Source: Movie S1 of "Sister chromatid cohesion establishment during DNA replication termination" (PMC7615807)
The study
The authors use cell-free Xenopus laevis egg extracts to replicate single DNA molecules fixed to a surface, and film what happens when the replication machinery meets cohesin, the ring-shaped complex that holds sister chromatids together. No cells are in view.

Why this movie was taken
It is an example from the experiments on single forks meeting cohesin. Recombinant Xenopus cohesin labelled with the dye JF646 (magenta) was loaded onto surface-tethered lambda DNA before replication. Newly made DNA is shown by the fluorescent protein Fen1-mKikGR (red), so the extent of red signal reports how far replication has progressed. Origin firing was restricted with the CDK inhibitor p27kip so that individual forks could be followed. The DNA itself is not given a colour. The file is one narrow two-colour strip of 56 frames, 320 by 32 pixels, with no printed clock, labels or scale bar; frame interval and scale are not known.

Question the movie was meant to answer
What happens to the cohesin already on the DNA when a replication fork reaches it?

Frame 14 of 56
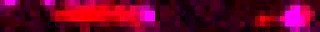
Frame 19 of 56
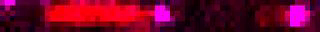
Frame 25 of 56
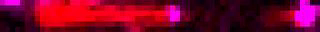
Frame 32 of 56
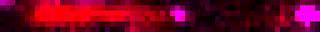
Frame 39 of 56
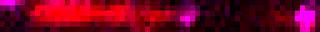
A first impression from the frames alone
Fen1 thins toward the cohesin-bearing fork but stays dense to the opposite edge. Frames: in frames 10 to 14 both tract ends look dense. From about frame 18 the inward end often tapers to a thin or patchy streak near cohesin (frames 19, 21, 25, 32), while the outward end mostly stays abrupt and bright. Known: the newest DNA behind a fork should carry flaps and PCNA. Inference: a fork moving cohesin may load less Fen1/PCNA just behind it, for example through crowding or altered lagging-strand synthesis. Since the outward fork comes from the same origin, it is a built-in comparison.

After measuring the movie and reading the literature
Fen1 label fades toward a cohesin-pushing fork
On one filmed DNA molecule the label on newly copied DNA is dimmer toward the fork that pushes cohesin, but the one other movie that could be measured shows no such dimming, so the cause is untested and cohesin is not supported as the reason.

The tests that would decide the cause cannot be run here: many paired forks with and without cohesin, a DNA stain, raw Fen1 intensity and labelled PCNA. What follows rests on one molecule showing the effect and one other measurable movie.

Movie S1 shows one replication bubble whose right-hand fork pushes labelled cohesin. Its Fen1 tract does fade toward that fork. With the cohesin colour removed, Fen1 behind the inner tip is about 0.7 of that behind the outer tip in 21 of 21 frames (18-38), against 0.84-0.93 before. Changing thresholds and windows keeps it at 0.67-0.75. The separate Fen1 panel of Fig. 1C shows the same fading. Clipping in the outer window (45-55%, frames 18-31) flatters its dense look.

The pattern is mainly a gradient in position. At equal age after fork passage, Fen1 is about 190-210 on the left and centre and falls to 113 toward mid-molecule, partly filling in later. The outer fork stops by about frame 30, so it is a poor control. Age-matching does not remove the asymmetry, however: 203 against 113 for positions passed at frame 18.

Cohesin as the cause is not supported. In movie S3 the cohesin-side/free-side ratio is at or above 0.99 in 12 of 13 measured frames. Re-measured over 27 settings, the median for the five frames with moving cohesin is 0.91-1.32, depending on how the tip is defined. That means no clear deficit and never the S1 value; it does not show that cohesin brightens Fen1. By eye, published panels are mixed. Fig. 1B is dense to a cohesin-pushing tip, Fig. S4E is dim where labelled cohesin was gone, and Fig. S6A is uneven with no cohesin channel. Against this reading, Fig. S2B right and Fig. S4C look thinner on the cohesin side for part of the time, and Fig. S2D right dims toward a stalling cohesin.

The likeliest account, at about 65%, is uneven Fen1 along this molecule from shape, optics, retention or age. That is inference; none of these was isolated, and the DNA is unstained.

The source paper displays the fading but does not discuss it in the passages I read, using Fen1 for tract length and tips. The nearest other opened papers, on nucleosome collisions and a review, also use Fen1 as a marker. No search result reports pushed cohesin lowering Fen1. It is a confirmed asymmetry on one molecule with an unsupported cause.

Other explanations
1. Cohesin lowers Fen1/PCNA behind its fork (about 8%). For: S1 (1 molecule), plus S2B right and S4C by eye. Against: S3 shows no such deficit, Fig. 1B dense.
The next three are overlapping contributors to the best explanation and are not separately tested.
2. Molecule shape or optics (DNA extension, TIRF depth): for, the gradient falls toward mid-molecule at fixed positions; against, the mid-strip bubble in S3 is bright.
3. Age and fork speed: for, the outer fork stops and inner positions gain signal with age; against, the age-matched asymmetry of 203 versus 113.
4. Clipping and denoising: for, 45-55% clipped outer pixels and Advanced Denoising in Methods; against, clipping hides contrast, and Fig. 1C agrees.
5. Local, fork-intrinsic Fen1/PCNA retention unrelated to cohesin: fits uneven tracts in Fig. S6A; untested.
6. Bright material at the bottom edge near x=125-145 adds patchiness but cannot produce the whole gradient.
About 27% remains undecided, because n=1 on each side.

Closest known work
Nearest opened: PMC7615807, the source itself, which displays this molecule's fading in Fig. 1C. Left as new is only the remark that the two ends differ, on one molecule.
- PMC7500940 (opened at Fen1 passages): same Fen1-KikGR assay with forks meeting nucleosomes; Fen1 as bubble marker. No Fen1-density comparison in the passages returned.
- PMC8056035 (opened at Fen1 passages): review; Fen1-mKikGR competes with endogenous Fen1 and is retained on nascent DNA. No taper in the passages returned.
- PMC6381796 (opened): no match for Fen1; not informative.
- PMC4534484, PMC7242910, PMC7571713 (abstracts only): PCNA unloading or loading and cohesion in yeast; none shows pushed cohesin lowering Fen1.

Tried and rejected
- Colour bleed-through: red-only windows agree.
- Repeated frames: none.
- Narrow low-Fen1 zone travelling with the tip: the age-matched profile shows mainly a positional gradient.
- My own claim that S3 is brighter on the cohesin side in 13 of 14 frames: miscounted and threshold-dependent; corrected after re-measuring.
- Cohesin dose within S1: suggestive only, as early blue is clipped and mixed with neighbours.
- Published kymographs were judged by eye, with mixed results.
- S4 and S7 folders were checked only for size and mean colour and are not evidence.

